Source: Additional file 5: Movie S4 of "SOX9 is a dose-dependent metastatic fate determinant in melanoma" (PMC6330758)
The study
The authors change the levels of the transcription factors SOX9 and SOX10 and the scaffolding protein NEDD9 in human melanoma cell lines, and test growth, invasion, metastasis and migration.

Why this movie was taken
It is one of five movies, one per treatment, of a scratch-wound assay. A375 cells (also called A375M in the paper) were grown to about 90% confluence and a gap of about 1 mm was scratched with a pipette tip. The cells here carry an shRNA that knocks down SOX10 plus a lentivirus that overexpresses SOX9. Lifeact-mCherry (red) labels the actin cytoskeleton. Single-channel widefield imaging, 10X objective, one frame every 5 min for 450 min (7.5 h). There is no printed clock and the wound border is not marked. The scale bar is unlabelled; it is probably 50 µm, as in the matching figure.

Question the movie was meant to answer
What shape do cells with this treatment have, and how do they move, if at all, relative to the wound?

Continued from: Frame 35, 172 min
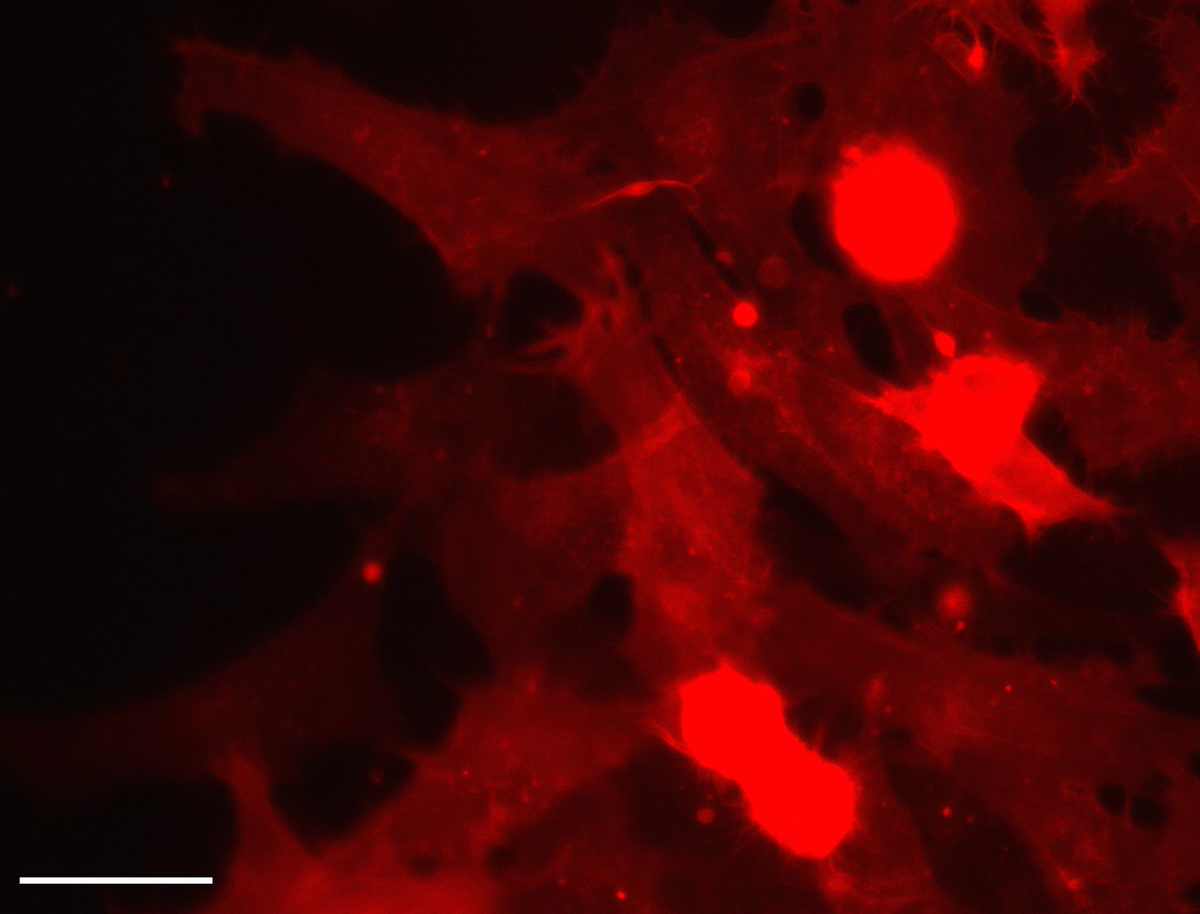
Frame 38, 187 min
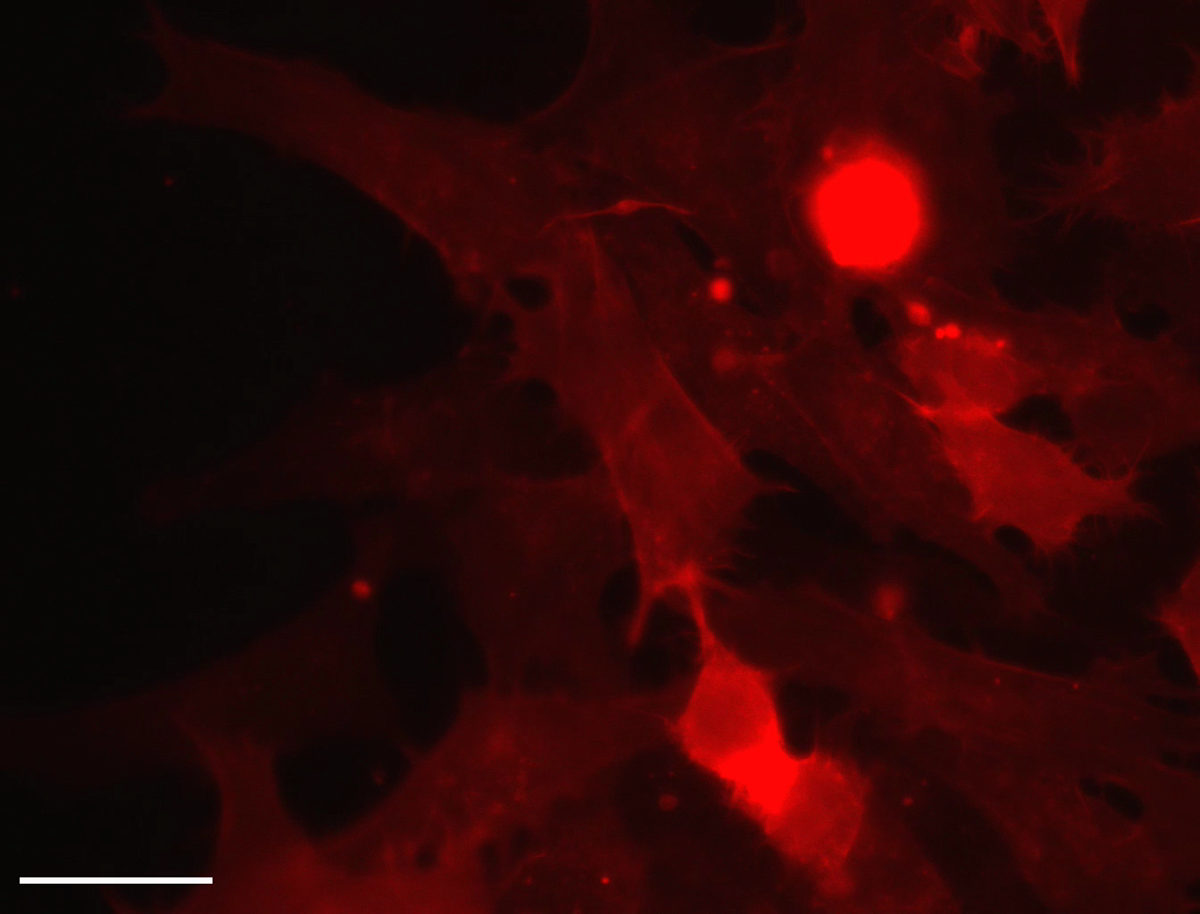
Division and migration now meet: the dividing cell's lobes begin to re-spread just as the migrating cell lets go beside them. Both lobes thin enough to show internal detail, the lower one increasingly so, and a broad F-actin-rich zone persists between them, probably the remains of the cytokinetic furrow or the overlapping edges of the two daughters. The upper lobe draws into a taper tethered to the migrating cell's rear.

That rear pulls forward roughly 20 µm, mostly by 177 min, leaving F-actin-rich spikes and a bare pocket, as expected when contraction strips adhesions. Its front spreads across most of the gap its fingers had probed.

The spiky cell and the body overlapping it now separate into two flattening cells with a sharp actin boundary. Both were already distinct before they massed together, so they are most likely overlapping neighbours rather than daughters. The spherical cell still shows no furrow.

At the border, the prominent cell's arm gains roughly 12 µm and splits into two points, while its body again lags.

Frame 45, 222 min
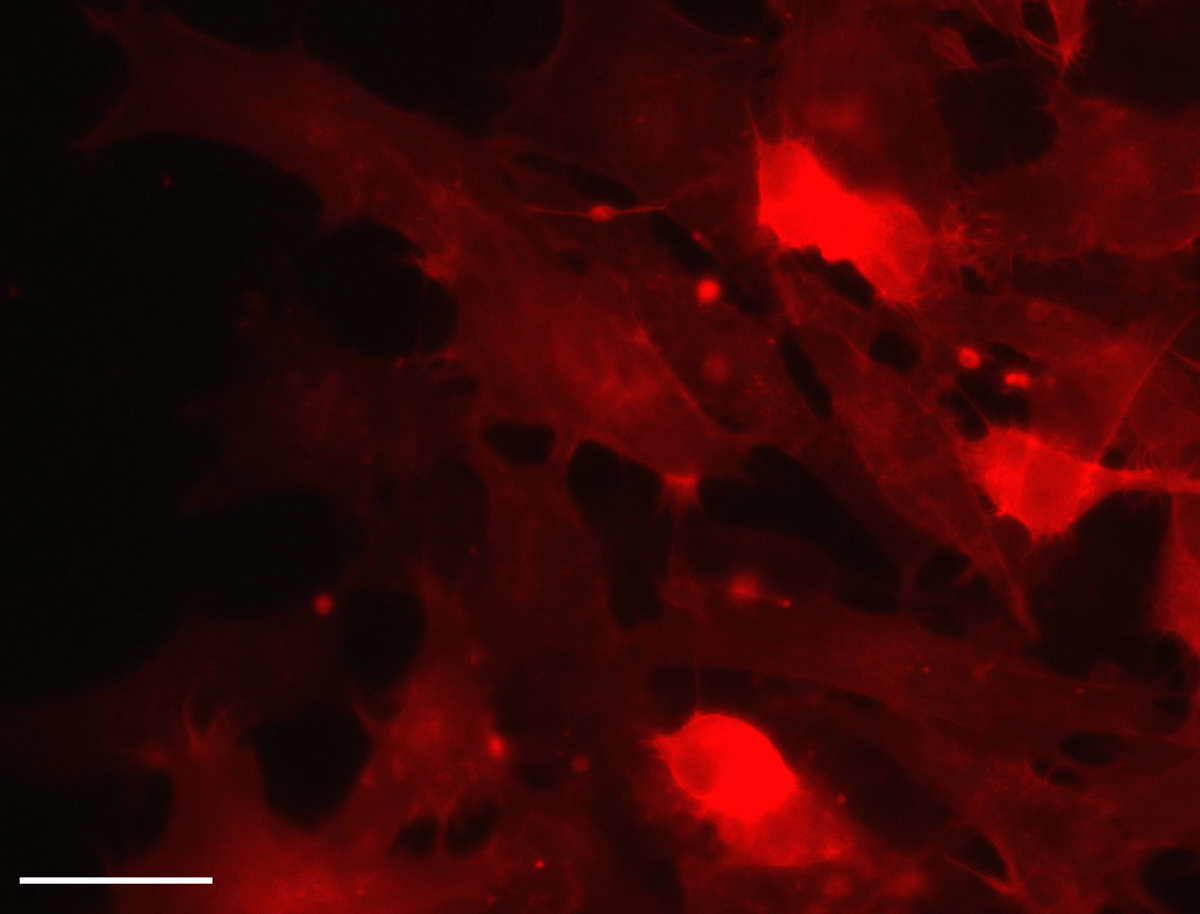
The long-rounded cell finally appears to divide, so delayed mitosis now fits better than detachment. It stays spherical until 192 min, then within five minutes elongates and indents on one side. By 212 min a thinner lobe spreads beside a brighter one, though separation is not clear. About two hours from contraction to furrow-like indentation is slow: in the companion scrambled-shRNA movie, two cells furrow about 45 and 80 min after rounding. One cell cannot tie the delay to SOX9 or SOX10, and strong illumination alone can prolong mitosis in other human cells (PMC10620154).

The earlier dividing cell's upper lobe loses its taper between 202 and 212 min and recoils into an ovoid, leaving a fine actin tether, while the lower lobe flattens. The migrating cell's rear advances about 25 µm, leaving an F-actin-rich point between bare pockets, and its broad front reaches the prominent cell's flank. That cell's two arm points advance roughly 12–18 µm.

The overlapping pair separates fully: the upper cell draws in its wound-facing end by 197 min, then re-spreads, while the lower extends a process away from the wound.

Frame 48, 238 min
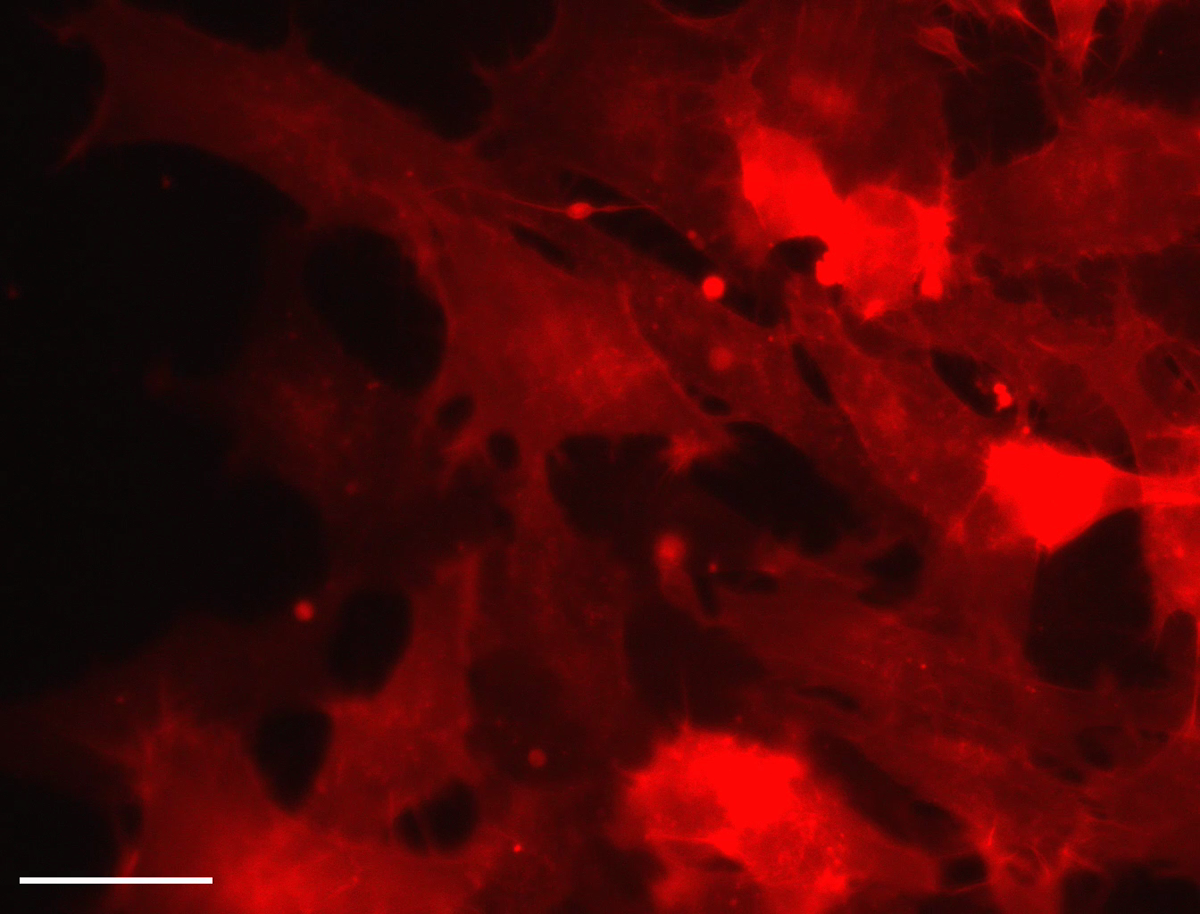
Post-mitotic re-spreading dominates this interval. The first divided cell's upper lobe, a smooth ovoid at 222 min, flattens within about 10 min into a broad, fringed body, probably as cortical tension falls and adhesions rebuild. In the late-dividing cell, the thinner lobe enlarges and extends fingers by 233 min. Its far side then gathers F-actin into a bright, jagged edge, suggesting ruffling or local withdrawal. An indentation persists between its lobes, but full separation is still not visible.

Nearby, the cell with the process away from the wound keeps about the same area while trimming some of its fringe; its lost internal detail matches the brightening of the whole field, so contraction is not shown. The straight actin cable above it disappears between 228 and 233 min, consistent with tension release, and a spindle neighbour's tail shortens by roughly 20 µm.

The wound edge moves more slowly: the prominent cell's arm points gain only about 5 µm, the migrating cell's rear point shortens, and a lower pocket narrows by about 10 µm.

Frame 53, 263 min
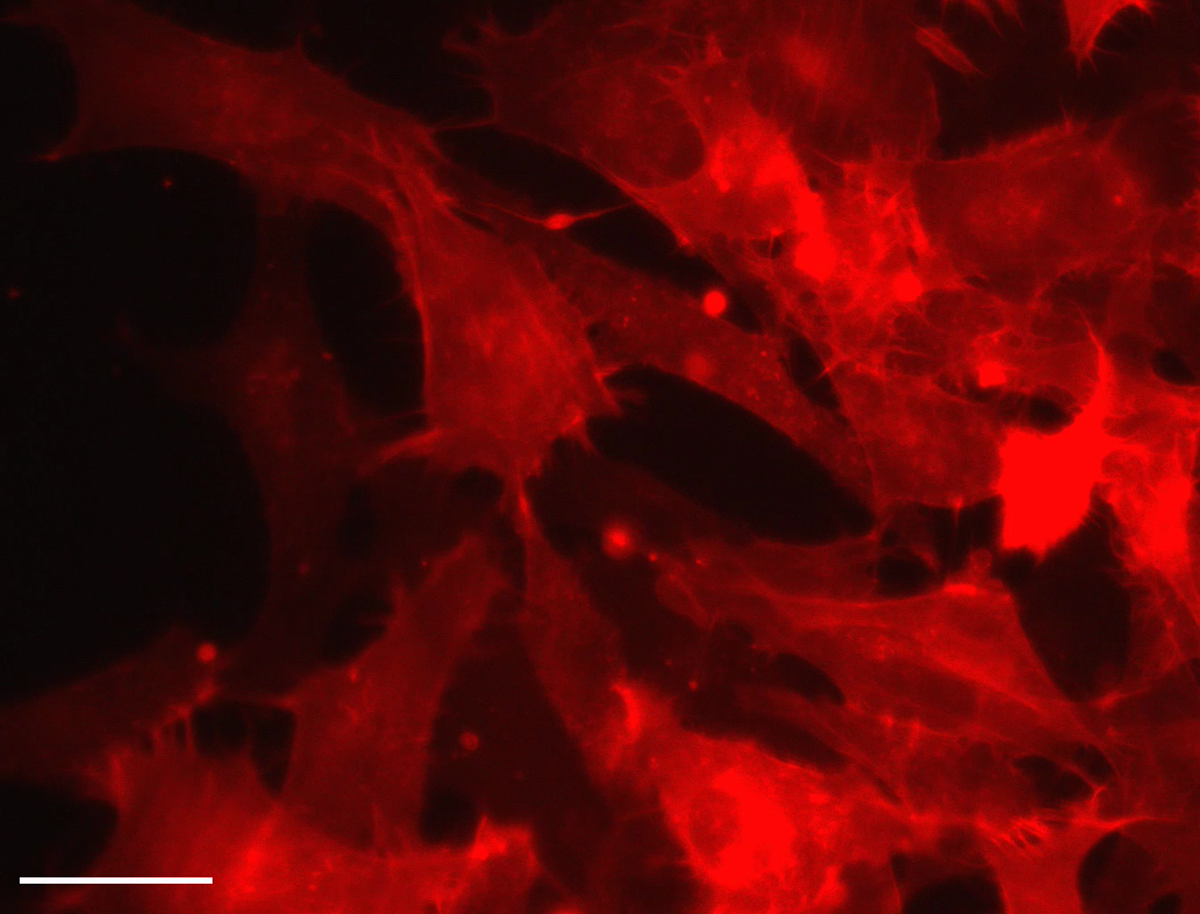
Contraction and release dominate behind the margin, and the migrating cell's rear finally gives way. Its rear point lets go mainly between 243 and 248 min, recoiling about 20 µm toward the wound and then slowing. The cell becomes compact, with a spiky rear, a concave wound-facing edge and fibres along its length, although sharper focus probably helps reveal these. Its lower side draws into a narrow tether where tapered neighbours meet, probably a shared site of traction.

Beside the compact bright cell with the process away from the wound, a spread neighbour detaches after 248 min and pulls back roughly 12 µm, leaving fine strands and a fibre-rich edge. The bright cell stays compact but replaces its sideways process with an upward spike by 263 min.

The late-dividing cell's two lobes thin and spread fingered edges, favouring completed division, though a clear boundary is still missing. At the wound, the dim cell's lower front gains about 15 µm, and the prominent cell's arm points extend about 6–14 µm.

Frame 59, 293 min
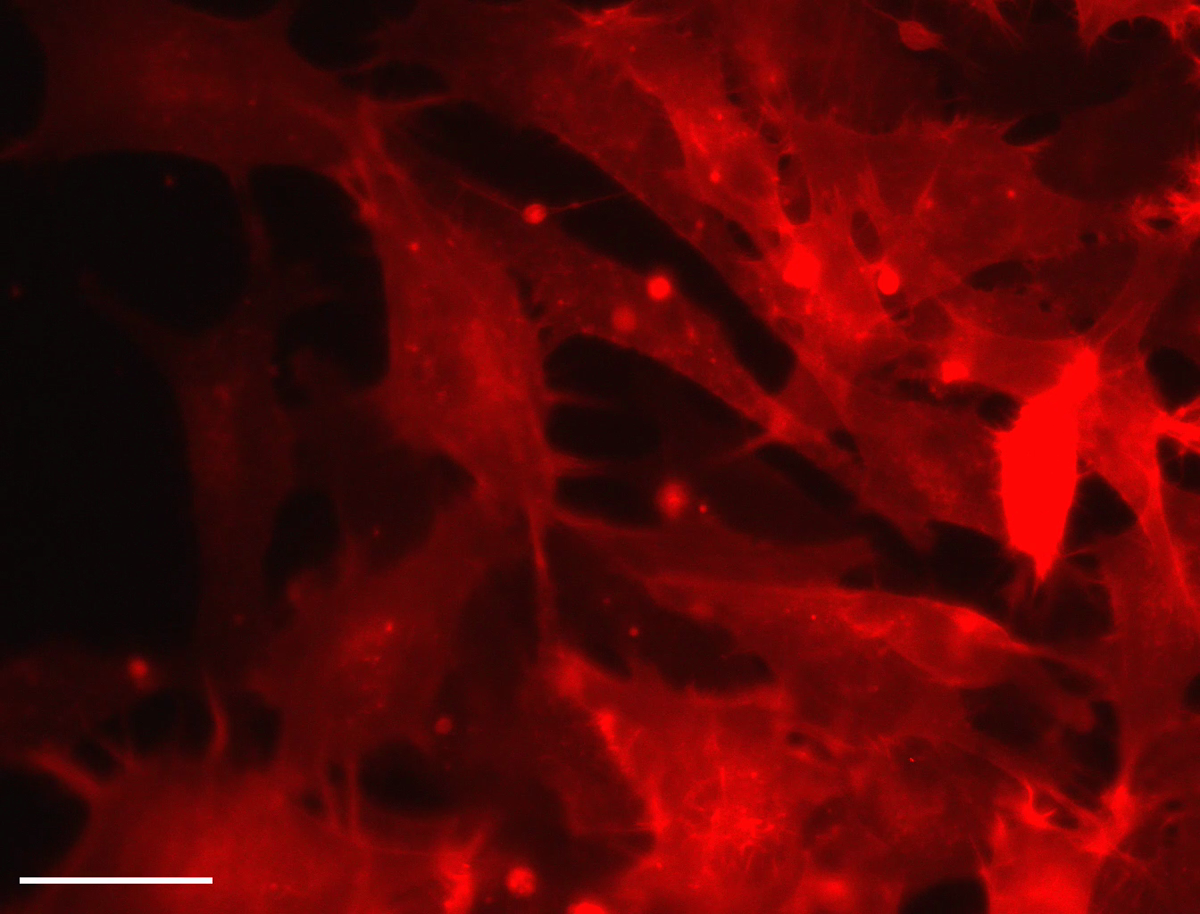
The wound-facing cells now couple protrusion to body movement better. The prominent cell's two arm points gain roughly 8–9 µm, and this time its rear, where it meets the migrating cell, follows by about 15 µm. Its earlier body lag therefore looks like delayed rear release rather than lasting anchorage. The migrating cell's spiky rear smooths and shifts about 15 µm, gradually; its front gains about 10 µm and internal puncta become visible, consistent with thinning as it elongates. It stays tethered below by an F-actin cord, whose branch to a neighbour disappears between 283 and 288 min. A dim sheet partly covers the bare space behind it, with bands reaching its rear. The dim border cell's front advances about 17 µm.

Farther back, the compact bright cell does not round. It narrows and extends a point opposite its earlier upward spike, mostly by 278 min, but the spike persists as a stout upward taper. The cell is therefore bipolar, probably held in tension between two adhesive ends, and shows no sign of mitosis. The spread neighbour below withdraws its rear into a blunt tail as the cell behind spreads into the vacated space.

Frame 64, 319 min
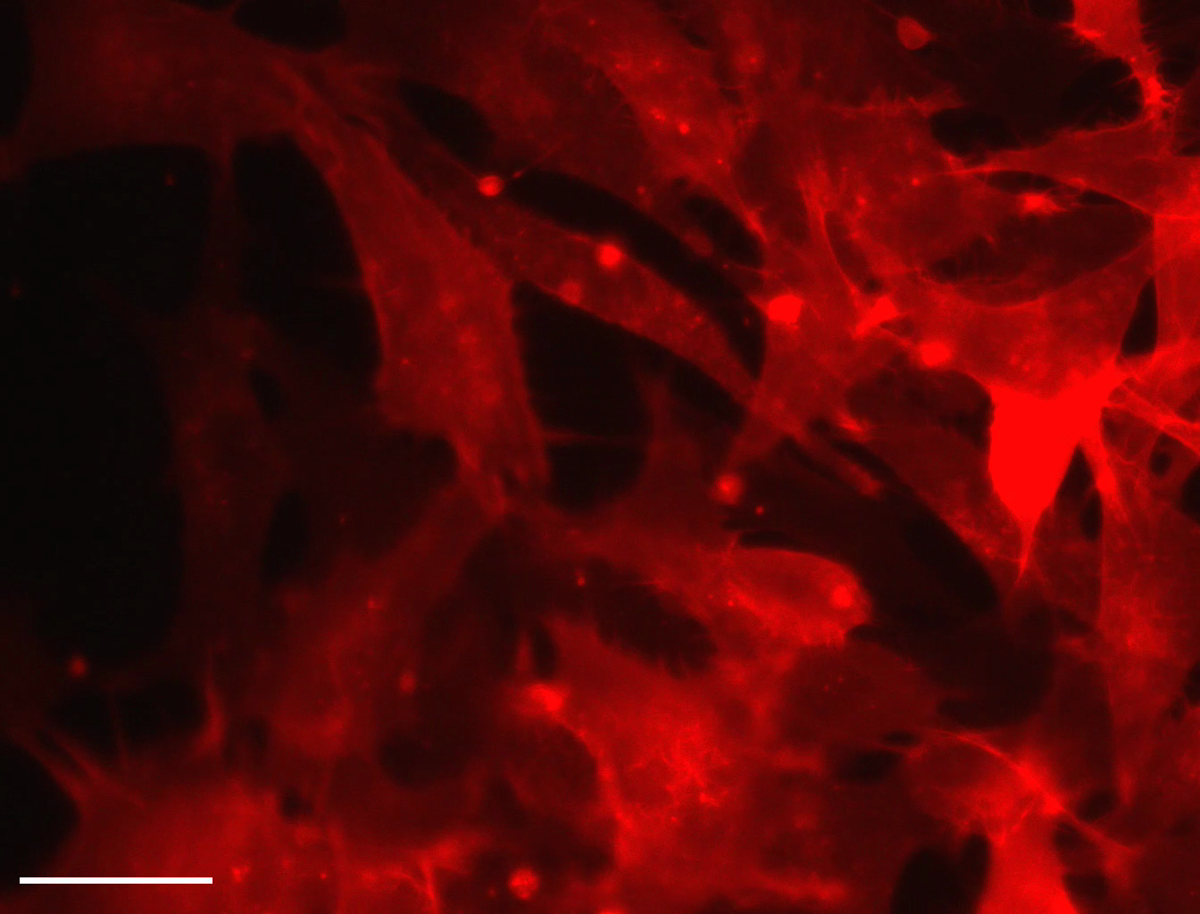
Rear release now carries a cell behind the margin toward the wound. The spindle cell with a blunt tail loses its rear hold after 303 min, and its trailing end recoils about 40 µm in ten minutes, then nearly stops. Its body shortens and brightens by 313 min, then partly dims, as expected if stored myosin tension thickens it before it relaxes.

The migrating cell's lower F-actin cord fades and disappears, and most bands behind its rear are lost, merging pockets into one bare space. Its rear moves only slightly, so losing these tethers brings no large recoil. The elongated cell behind it advances steadily, its puncta shifting about 15 µm toward the wound, while the dim border cell's front gains only about 5 µm.

The compact bright cell keeps its lower point but pushes a fringed lamella from its upper taper by 303 min, which consolidates into a stout arm. Its two ends now compete, with neither yet giving way.

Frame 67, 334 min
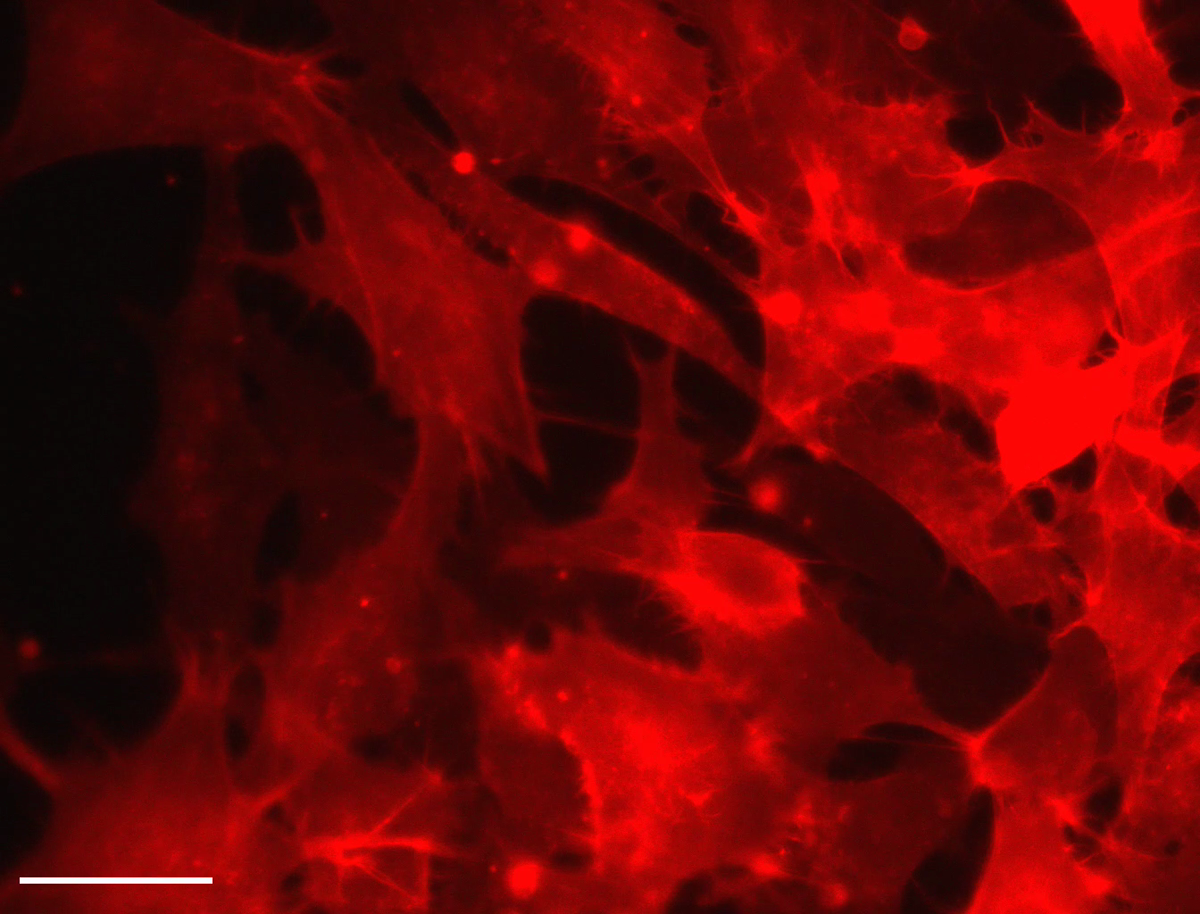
Competition between protrusions now resolves in the compact bright cell. Its lower point recoils about 25 µm, more than half of it in the first five minutes and then progressively less, while the opposite arm persists and broadens into the body. This decelerating recoil fits adhesion loss followed by release of actomyosin tension.

The migrating cell opens a second front: by 329 min it has pushed a spiky process from its wound-facing side, which lengthens to roughly 25 µm and meets the dim border cell by 334 min, dividing the pocket between them. Its rear hardly moves, so this is protrusion before translocation.

The blunt-tailed spindle cell's earlier stop was only a pause. Its rear jumps another 14 µm toward the wound, mostly between 324 and 329 min, as expected from successive adhesion release. The elongated cell instead glides, its puncta advancing about 9 µm. The dim border cell's front gains only about 5 µm. Widespread brightening and sharper fibres probably reflect exposure or focus rather than actin assembly.

